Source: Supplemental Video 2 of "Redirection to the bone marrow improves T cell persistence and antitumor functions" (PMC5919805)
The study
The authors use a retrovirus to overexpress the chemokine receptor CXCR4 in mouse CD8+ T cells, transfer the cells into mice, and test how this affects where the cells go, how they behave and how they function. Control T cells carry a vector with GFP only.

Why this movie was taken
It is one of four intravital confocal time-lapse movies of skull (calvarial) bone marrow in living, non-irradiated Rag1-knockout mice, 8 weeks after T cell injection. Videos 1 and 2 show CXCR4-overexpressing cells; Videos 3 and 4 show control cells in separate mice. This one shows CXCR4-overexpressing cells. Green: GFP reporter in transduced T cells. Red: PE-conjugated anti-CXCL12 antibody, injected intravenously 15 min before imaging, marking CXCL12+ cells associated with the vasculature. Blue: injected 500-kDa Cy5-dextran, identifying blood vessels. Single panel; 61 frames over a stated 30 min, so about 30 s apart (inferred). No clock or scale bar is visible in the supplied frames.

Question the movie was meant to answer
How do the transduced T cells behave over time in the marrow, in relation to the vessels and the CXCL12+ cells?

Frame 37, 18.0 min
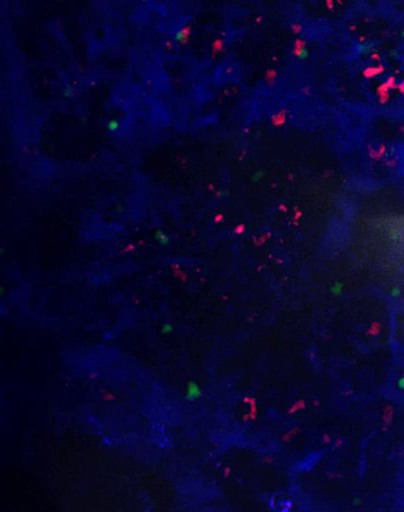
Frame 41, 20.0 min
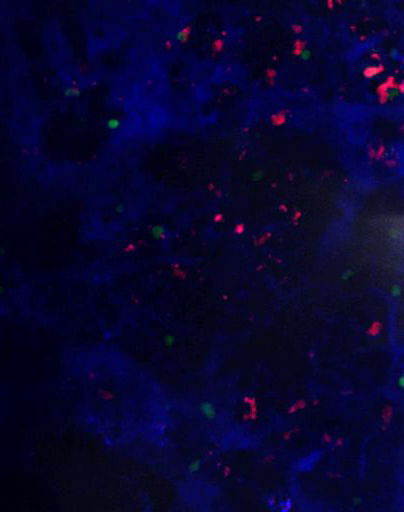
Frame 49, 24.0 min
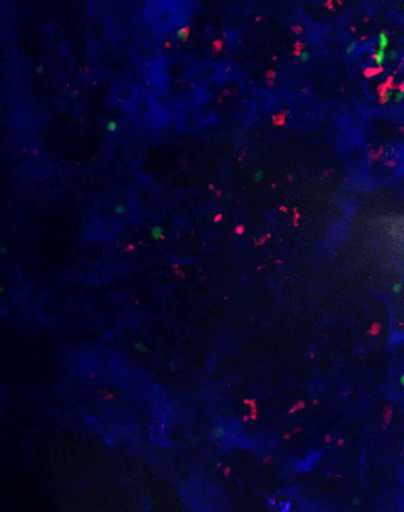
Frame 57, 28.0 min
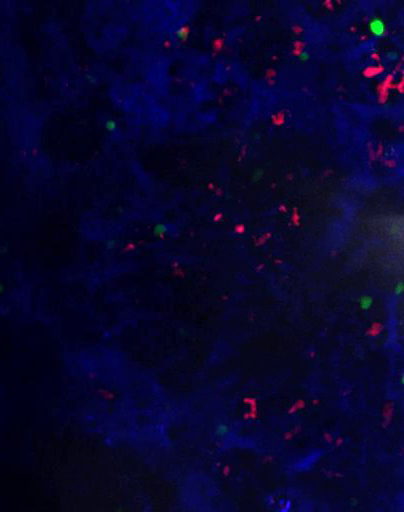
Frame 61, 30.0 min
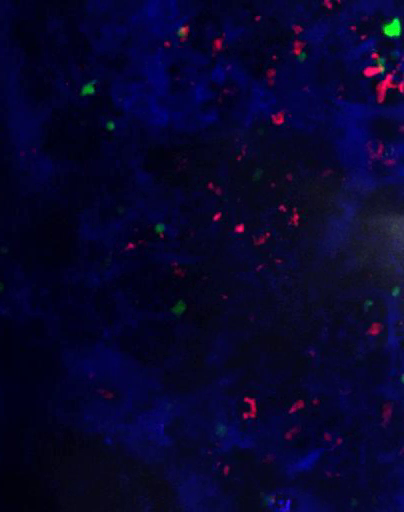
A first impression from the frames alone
A thin beaded CXCL12+ strand becomes visible where a T cell had been stretched and then pulled free. Seen: late in the movie a faint beaded diagonal line carrying the antibody signal lies beside the branched process. It is clearest from about 23 min to the end and was not obvious earlier. It appears around the time a T cell is elongated and bent in this gap (22-24.5 min), and it remains after the cell leaves. Inference: it could be a retraction fibre or membrane tether carrying antibody-labelled CXCL12, a thin process extended by the CXCL12+ cell, or a fine vessel wall coming into focus. No note mentions the strand. If the T cell made it, the crawling cell would be remodelling or dragging its chemokine substrate.

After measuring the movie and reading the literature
Late CXCL12 strand probably not T-cell-made
A thin antibody-stained line does appear late in the movie, but in this single case it begins before the stretched T cell arrives and lies off that cell's path, so it is more likely a labelled process or vessel edge coming into view than something the T cell pulled out.

What cannot be tested comes first: these files have no z-stack, T cell membrane dye or stromal reporter, so neither the strand's identity nor the cause of its appearance can be proved. There is one strand, in one movie.

The claim is that a T cell, stretched and then freed from a CXCL12+ patch, left a beaded strand carrying the anti-CXCL12 label. The strand is real. A thin diagonal about 21 px long stands out from about frame 46 to the end and is absent as a line in the first 25 frames. It lies right of the branched body and runs off the image, not in the gap the T cell occupied.

The order is wrong for that T cell. The strand's middle, inner and outer parts first exceed baseline at frames 31, 36 and 39; the cell is first seen at 41-42. While stretched it stays at least 12.5 px away at the two stricter thresholds, and it leaves straight upward. A faint link does lie at its tail, but it was already there in the opening frames. Of 16 ended T cell contacts at 5 of 18 labelled bodies, only this corner holds such a strand.

One result goes against me. An earlier bright T cell came within 2-4 px of the inner end at frames 28-29, shortly before the middle and inner parts rose. The outer part came later and from the image edge, so I give this about 6%, and all T-cell-made versions about 8%.

The likeliest cause, by inference, is slow focal or tissue shift (about 57%). Labelled structures change gradually across the field: 14 of 67 objects more than double and 18 more than halve. In the strand's own window 15 patches gained and 16 faded, 25 of these 31 with no T cell nearby. Yet such change was slowing by then, and only 1 of 67 objects brightened more than 1.5-fold between frames 37-41 and 57-61. True extension of a process, or movement of a labelled fragment, therefore stays at about 33%.

No T-cell-made strand was found in the 3 other movies opened; one spot at the edge of Video 3 remains unresolved. In the passages and figures seen, the paper describes T cells scanning CXCL12+ cells and no strand. Its Supplemental Figure 3 shows that the injected antibody can mark thin lines along vessels. The nearest published case, CXCL12-bearing retraction fibres of stem cells, is not needed here. Nothing new is established; interest is low.

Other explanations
1. Tether or retraction fibre from the stretched T cell: about 2%. For: rough coincidence. Against: onset first, wrong place and direction, no bright green on the strand.
2. Strand seeded by an earlier T cell: about 6%, raised after the onset test. For: bright T cell 2-4 px from the inner end at frames 28-29, with middle and inner red rising at 31-36. Against: a faint dot at frames 17-18 and the rise already starting at about 27; outer part rises only at 39, from the edge; weak green along the path at frames 8-10 left no line for many minutes. Not excluded.
3. Active process extension by a CXCL12+ stromal, endothelial or phagocytic cell, or a motile labelled fragment: about 33%. For: edge blob moves inward and joins a pre-existing dot; field-wide change is slowing. Against: 25 other patches change in the same window away from T cells; the frame edge cuts the structure; no lineage marker.
4. Codec or display artefact: about 2%. Persists 15 or more frames. Ringing surrounds bright green cells but is not seen at the strand.

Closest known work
Nearest: PMC11067256 (opened): adipose-derived stem cells make CXCL12-rich migrasomes on retraction fibres. Same: beaded CXCL12-bearing fibres. Differs: made by the CXCL12 source cell, other tissue, no T cell.
PMC5919805 (opened): same movie, T cells scan CXCL12+ cells, no strand.
PMC4961461 (opened): skin perivascular macrophages protrude into vessels and capture intravenous dextran; differs in tissue and probe.
PMC8063926 (opened): processes of CXCL12-abundant reticular cells wrap sinusoids and are inferred to retract at megakaryocyte contacts; fixed tissue.
Not opened: PMC6446728, PMC6211653. Left as new: nothing established; at most one unexplained strand.

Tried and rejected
Fibre from the stretched T cell: rejected by onset, position and direction. Lateral drift alone: too small, under about 1.5 px after frame 31. Global brightness: mean red 5.9 to 5.7, blue 54 to 43. Other detector hits as new strands: mostly existing bodies brightening. Tail link as a new tether: already there at frames 1-10. Could not run: z-shift measurement, membrane or lineage labels, physical size (no scale bar).

